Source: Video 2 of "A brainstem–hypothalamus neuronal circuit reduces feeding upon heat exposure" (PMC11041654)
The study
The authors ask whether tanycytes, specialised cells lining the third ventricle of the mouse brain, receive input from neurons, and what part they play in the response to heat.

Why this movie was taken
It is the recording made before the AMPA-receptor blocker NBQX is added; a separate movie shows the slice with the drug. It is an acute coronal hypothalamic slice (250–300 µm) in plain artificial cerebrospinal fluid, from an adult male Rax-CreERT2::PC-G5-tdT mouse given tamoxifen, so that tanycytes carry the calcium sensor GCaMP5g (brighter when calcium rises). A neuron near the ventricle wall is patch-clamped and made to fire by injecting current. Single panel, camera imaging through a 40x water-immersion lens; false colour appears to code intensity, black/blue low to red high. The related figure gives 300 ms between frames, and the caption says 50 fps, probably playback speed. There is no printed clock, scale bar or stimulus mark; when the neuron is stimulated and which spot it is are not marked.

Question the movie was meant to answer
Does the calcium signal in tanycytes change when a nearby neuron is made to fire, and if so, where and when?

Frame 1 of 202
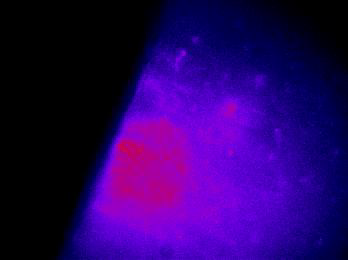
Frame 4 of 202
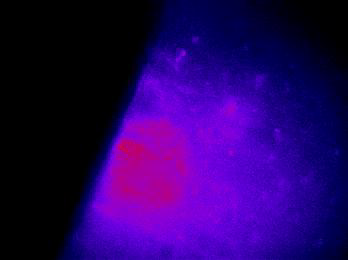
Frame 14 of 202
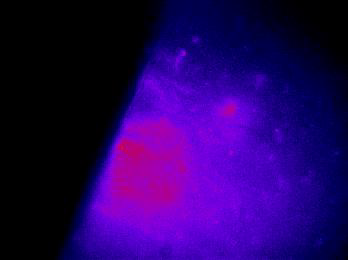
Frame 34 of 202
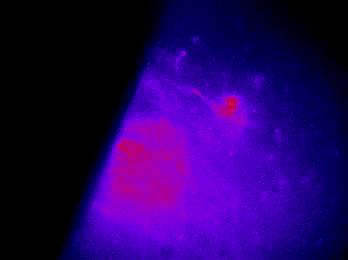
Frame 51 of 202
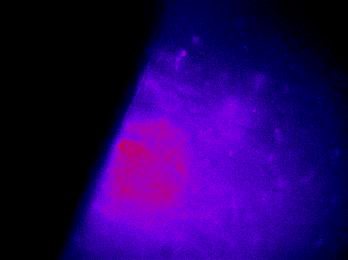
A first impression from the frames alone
Calcium appears in order, from the body outward along the process, and clears from the process first. Seen: the body and process base light around frames 31-32, the stretch nearer the ventricle reaches half its rise at about frame 35, and the process is lost by frame 48 while the body persists. The lag is about 1 s. Established: tanycytes are usually described as having one process running from the wall into the tissue, so a signal running from deep tissue toward the fluid could carry neural information to the ventricular end. Inference: store release or diffusion is likelier than uniform depolarisation. The outer process may also simply have slower entry or fewer channels.

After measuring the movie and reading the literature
Calcium fills one process toward the ventricle
In one event in one cell, as a nearby neuron was made to fire, calcium rose first in the cell body and the base of its process, then further along the process toward the brain ventricle about 1.2 seconds later, fading before the wall.

The tests that would decide the mechanism, emptying stores, blocking IP3 receptors and fast line scans, cannot be run on this movie. What follows rests on one event in one process of one cell.

That cell responds near frame 30, where ED Fig. 7a marks the first stimulus. Its body and process base light together, then the process fills toward the ventricle. Half-rise moves from frame 30.6 at the base to 34.9 about 29 pixels out, or 1.24 s at 300 ms per frame. Simultaneous rise with the same noise would give 30.7-31.4 at the outer end. The order survives lower thresholds, background subtraction and sensor correction, though the two outermost bins are noisy and swap at half-rise.

Several measurements go against the claim or my first reading. The body is not the sole source: the base starts with it and the deep side lights too. The process does not reliably clear first; the one-frame lead disappears with another baseline. The front's apparent slowing weakens or vanishes after correction, so diffusion cannot be told from a constant-speed wave. The signal fades and the last stretch before the wall stays flat, so delivery to the ventricular end is not seen.

The second event matters most. Around the figure's second arrow, frames 180-202, a filament joining the far end of this process lights alone while body and mid-process do not change. So the order holds in one of two events. Either the far segment has its own input, or a touching neighbour does. The body was also silent at this second pulse before NBQX, so its silence in the drug movie is weak evidence about the drug for this cell.

I favour a decremental intracellular spread at a little over even odds. Regenerative release and slower local entry remain open. The cell's identity is uncertain: its body lies 45-60 um from the wall (inferred scale).

The paper says waves first travel through a single filament, citing another movie. Its figures of this experiment, Fig. 3 and ED Fig. 7, give no timing along a process. Earlier work reports travel both ways and 2.4 um/s from a stimulated soma. What is left is one timed example running toward the ventricle, perhaps at 11-15 um/s. None of five other movies repeats it cleanly; one KCl filament hints at it and one PTX filament perhaps reverses it.

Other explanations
1) Regenerative store-release wave: about 20%, raised because constant speed is acceptable after correction and 11-15 um/s is usual for such waves (established knowledge). Against: amplitude fades toward the wall.

2) Later or slower local entry in the outer process, no transport: about 20%. For: the second event lights a far segment alone. Against: a smooth delay over adjacent bins, including at 30% of rise.

3) Identity rival, overlapping the others, about 25%: the cell is the patched neuron or another parenchymal cell. For: position, raised calcium before the pulse, body traces falling to about half F0, silent at the second pulse. Against: Rax-Cre restricted sensor. Spike-driven entry alone should look simultaneous at 300 ms (established knowledge).

4) Artefact of glare, threshold, colour table, drift or compression: about 5%.

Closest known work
Nearest: PMC7322081 (opened). One stimulated tanycyte soma gives a Ca2+ wave along its process at 2.4 +/- 0.5 um/s (n=13). Same: soma-to-process spread in a single cell. Differs: infrared trigger, wall-to-deep direction, slower, continuing out of view.

PMC5363357 (opened): tanycyte processes carry Ca2+ signals in both directions. Same: travel toward the ventricle. Differs: no neuronal trigger in the passages read.

PMC8806189 (opened): neural activity evokes compartmentalised Ca2+ in Mueller glia. Similar: independent compartments. Differs: tissue and age.

PMC11041654 (source, opened): single-filament wave stated for Video 1.

Left as new: one timed example, during neuronal stimulation, running from a deep body toward the ventricle, apparently several times faster, and fading before the wall.

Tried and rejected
Rejected as causes: drift, clipping, repeats, colour-table error; noise or threshold; glare and sensor non-linearity. Dropped from my first report: 'the front slows' as shown. Not supported: process-first clearing, a wall response, clean repeats in Videos 1, 5, 8, 11.

